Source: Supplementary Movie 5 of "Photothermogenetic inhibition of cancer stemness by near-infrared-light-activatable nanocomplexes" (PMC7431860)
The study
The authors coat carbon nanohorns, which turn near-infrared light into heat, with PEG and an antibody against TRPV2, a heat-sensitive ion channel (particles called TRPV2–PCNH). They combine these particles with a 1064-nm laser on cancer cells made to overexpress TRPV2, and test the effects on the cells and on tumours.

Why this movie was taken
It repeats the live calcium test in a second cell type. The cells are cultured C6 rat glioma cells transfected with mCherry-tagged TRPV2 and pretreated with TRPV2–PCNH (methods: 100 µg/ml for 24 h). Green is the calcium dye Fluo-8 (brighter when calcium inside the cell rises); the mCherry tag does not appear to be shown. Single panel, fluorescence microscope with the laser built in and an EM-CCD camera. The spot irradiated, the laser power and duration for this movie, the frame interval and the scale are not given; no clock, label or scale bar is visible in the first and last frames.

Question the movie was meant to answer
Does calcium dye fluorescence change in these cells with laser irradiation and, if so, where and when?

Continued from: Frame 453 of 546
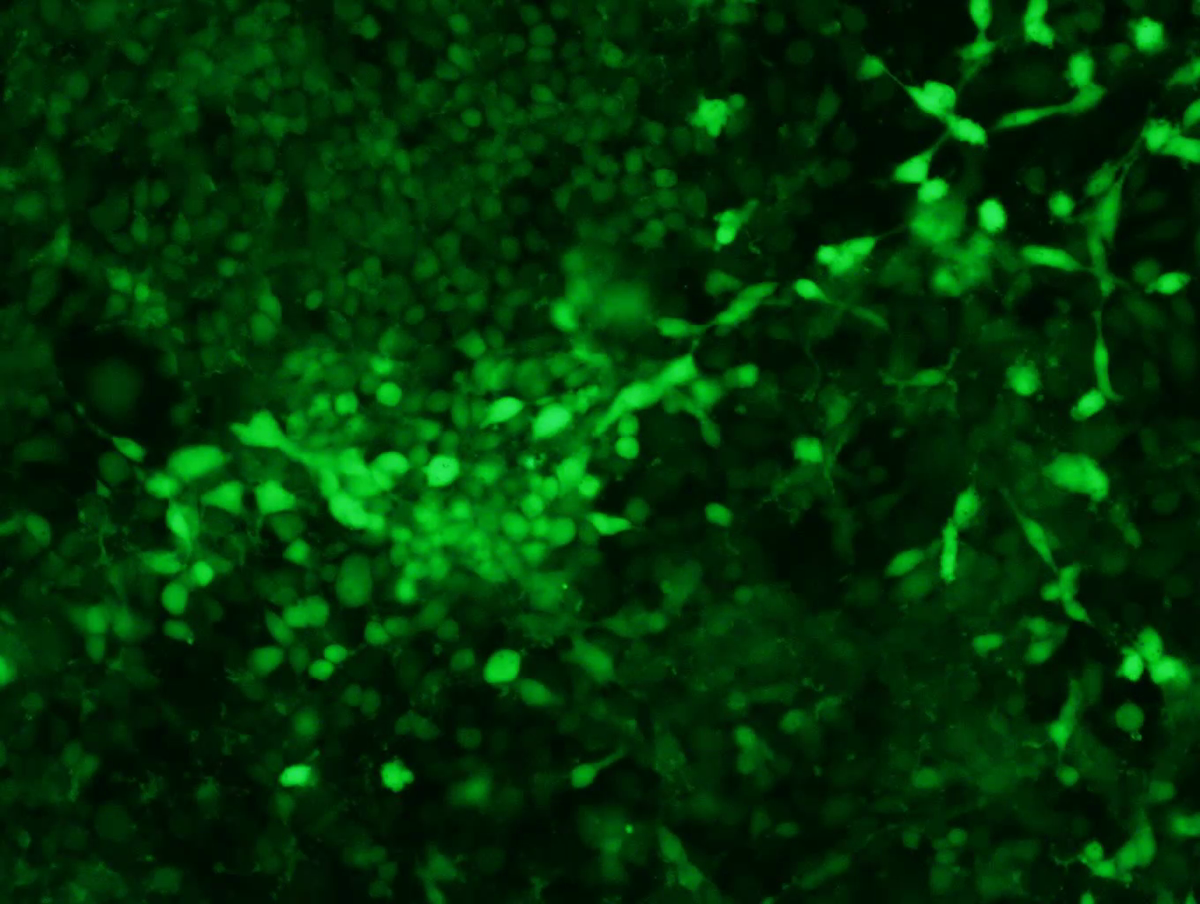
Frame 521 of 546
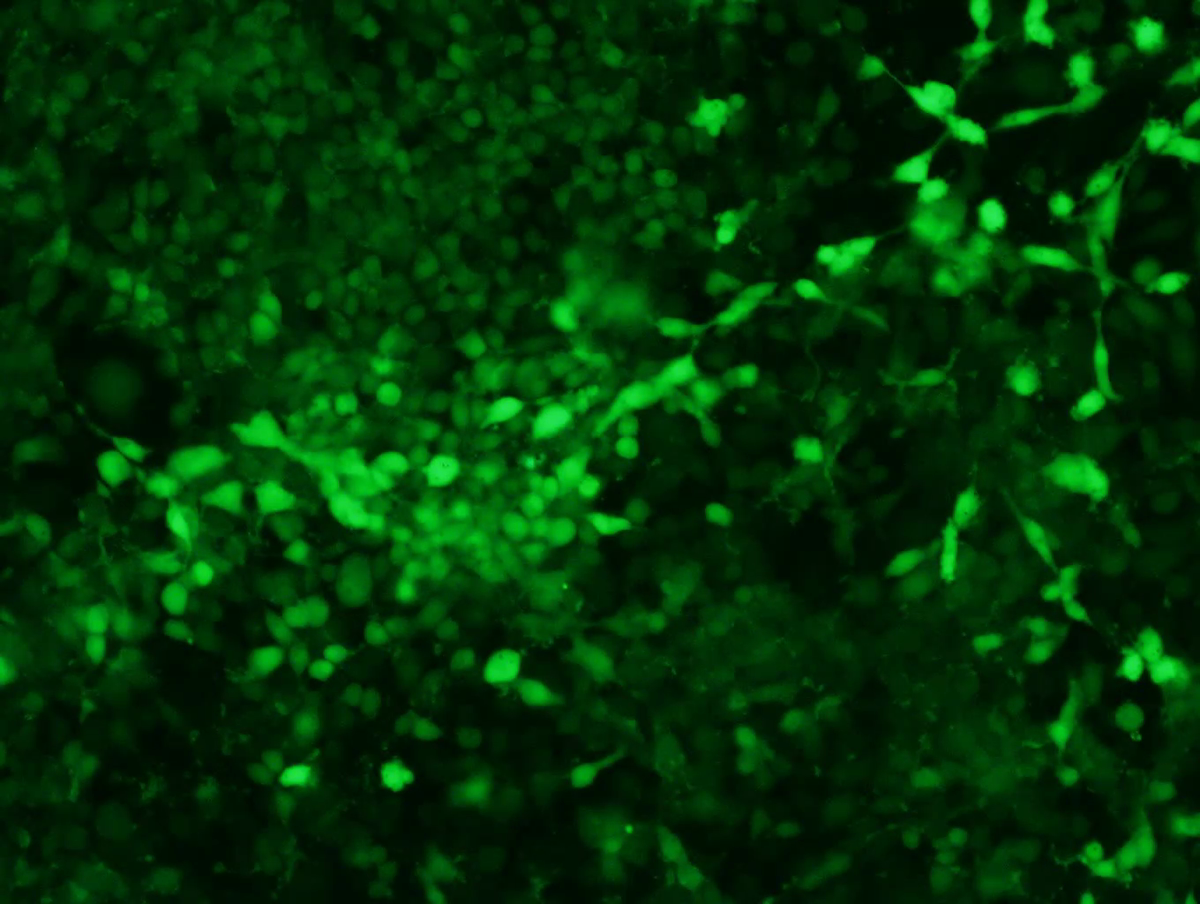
Calcium recruitment is slowing to a few cells at the outer edge, while the fading behind it deepens. A round cell touching the outermost spindle cell climbs from near baseline after frame 453, is bright by 487 and is levelling off by about 517, though its bright neighbours responded long before. A small pair farther down the left flank, an oval cell along the lower rim and cells at the upper-left margin also gain signal, more modestly. Such late, isolated responses fit a weakening stimulus reaching cells with higher thresholds, perhaps those with fewer receptors or channels.

Cells around the focus have now lost nearly half of their peak rise, and cells along the rims are declining too, all keeping their outlines. The decline follows the order of recruitment, with earlier responders further along. Most bright cells far away do not fade similarly, so general bleaching is a weaker explanation than partial calcium clearance, TRPV2 inactivation or slow dye leakage. Heat quenching is unlikely, since the laser has probably been off since about frame 139. Most recruited cells remain well above their starting signal, so recovery, if this is recovery, is incomplete. The distant dense layer is still at baseline.

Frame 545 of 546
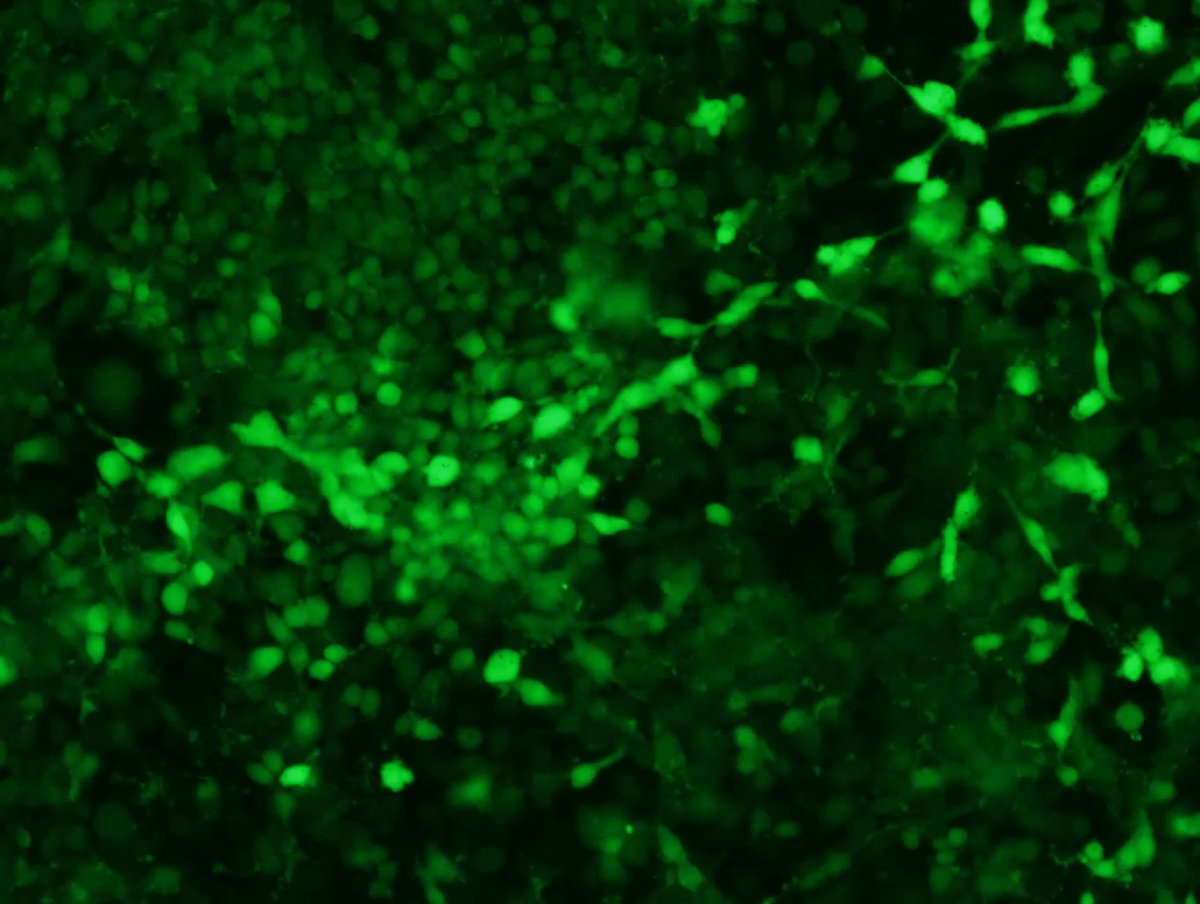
The calcium response has almost stopped spreading, but it is not at rest: earlier responders are still slowly losing signal. Cells at the focus and along the nearer rims lose a further tenth or less of their remaining rise from frame 521 to 545, at about the same pace as before, and keep their outlines. The latest left-flank recruits nearly hold, and a cell at the far left edge is still climbing. Clearance, channel inactivation or dye loss therefore probably now slightly outweighs calcium entry in the older responders, though none returns to baseline.

Over the whole movie, the rise began in one small group, spread unevenly and mainly leftward, and stayed regional, with the distant dense layer still dim. The temporary dimming around the focus suggests heating from about frame 110 to 139, so nearly all recruitment came after the laser. That suits local heating opening TRPV2 or injuring the first cells, followed by a diffusing signal such as ATP recruiting the rest. Without C6 cells lacking TRPV2 or particles, heat-damaged membranes remain a possible cause. Retained dye argues against widespread rupture, but cannot show whether these cells will survive.

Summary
C6 cells keep cytosolic calcium low with pumps, so opening TRPV2 in the plasma membrane would let calcium flood in. Antibody-targeted nanohorns are meant to supply the heat locally. Until about frame 107 the culture stays near baseline, apart from two distant bright cells that gain 15–25% early and later dim. From about 112 the dye dims by a few per cent across the field, most strongly around one spot, and recovers between 139 and 154. This is probably the footprint of laser heating. Two cells at that spot brighten by 112, one becomes an irregular, very bright body beside dark specks by about 125, and neighbours follow by 139. Recruitment is fastest at 139–152, fills a broad patch by 317, takes in a left-flank group around 328–351, lower-left cells at about 395–430 and a few edge cells by 487–517, then nearly stops.

About 94% of the area finally recruited switched on after frame 138, when heating had probably ended. Early responders lose about half of their peak rise by the end, in the order they were recruited, while later ones stay high. Local heating that opens TRPV2 or injures the first cells, followed by a diffusing signal such as ATP, is plausible but unproven. In C6 cells ATP evokes both store release and sustained entry (PMC2807438), so sustained signal does not by itself point to TRPV2.

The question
The movie answers this largely. Fluo-8 signal clearly changes: it is low across the future response area in frame 1, focal by 139, a broad patch by 317, and extended along the left and lower-left by 453 and 545. The distant dense layer stays dim, so a general illumination change cannot explain it. Laser timing is not marked, but the dimming centred on the focus suggests irradiation there from about frame 110 to 139; similar dips of about 20–27 frames occur in the study's other movies, including cells without particles or added TRPV2. The first cells then respond within a few frames. In the study's U2OS movies, laser with particles but no added TRPV2, or with TRPV2 but no particles, gave no comparable rise, which supports a need for both in that cell type. With no matching C6 controls or calcium-free medium, this movie cannot show that TRPV2 carries the calcium rather than heat-damaged membranes or ATP-activated entry.

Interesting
1. A cell at the focus turns into an irregular, very bright body beside dark specks at about 118–127, during the probable heating, and then shrinks and fades beside a lasting dark gap. It may have ruptured or blebbed, or a bubble or hot nanohorn clump may have formed, releasing ATP (moderately sure of local injury, unsure of its role). Propidium iodide would test rupture; apyrase or P2 receptor blockers would test ATP.

2. Most recruitment follows the probable end of heating, skips dim cells, and advances on the left flank at a fairly steady pace rather than slowing as simple diffusion would. Renewed release from responding cells, medium flow, or uneven receptor, TRPV2 or particle load could cause this (pattern clear, cause unknown). Each cell's delay could be compared with its mCherry signal, particle load and measured temperature, with and without flow.

3. Small dark spots in a bright cell left of the focus, and faintly in one on the lower rim, are already present in frame 1, before any response. They are probably vacuoles or nanohorn clumps from the pretreatment rather than heat injury (fairly sure they are not caused by the laser). Labelled nanohorns and a lysosome dye would distinguish these.

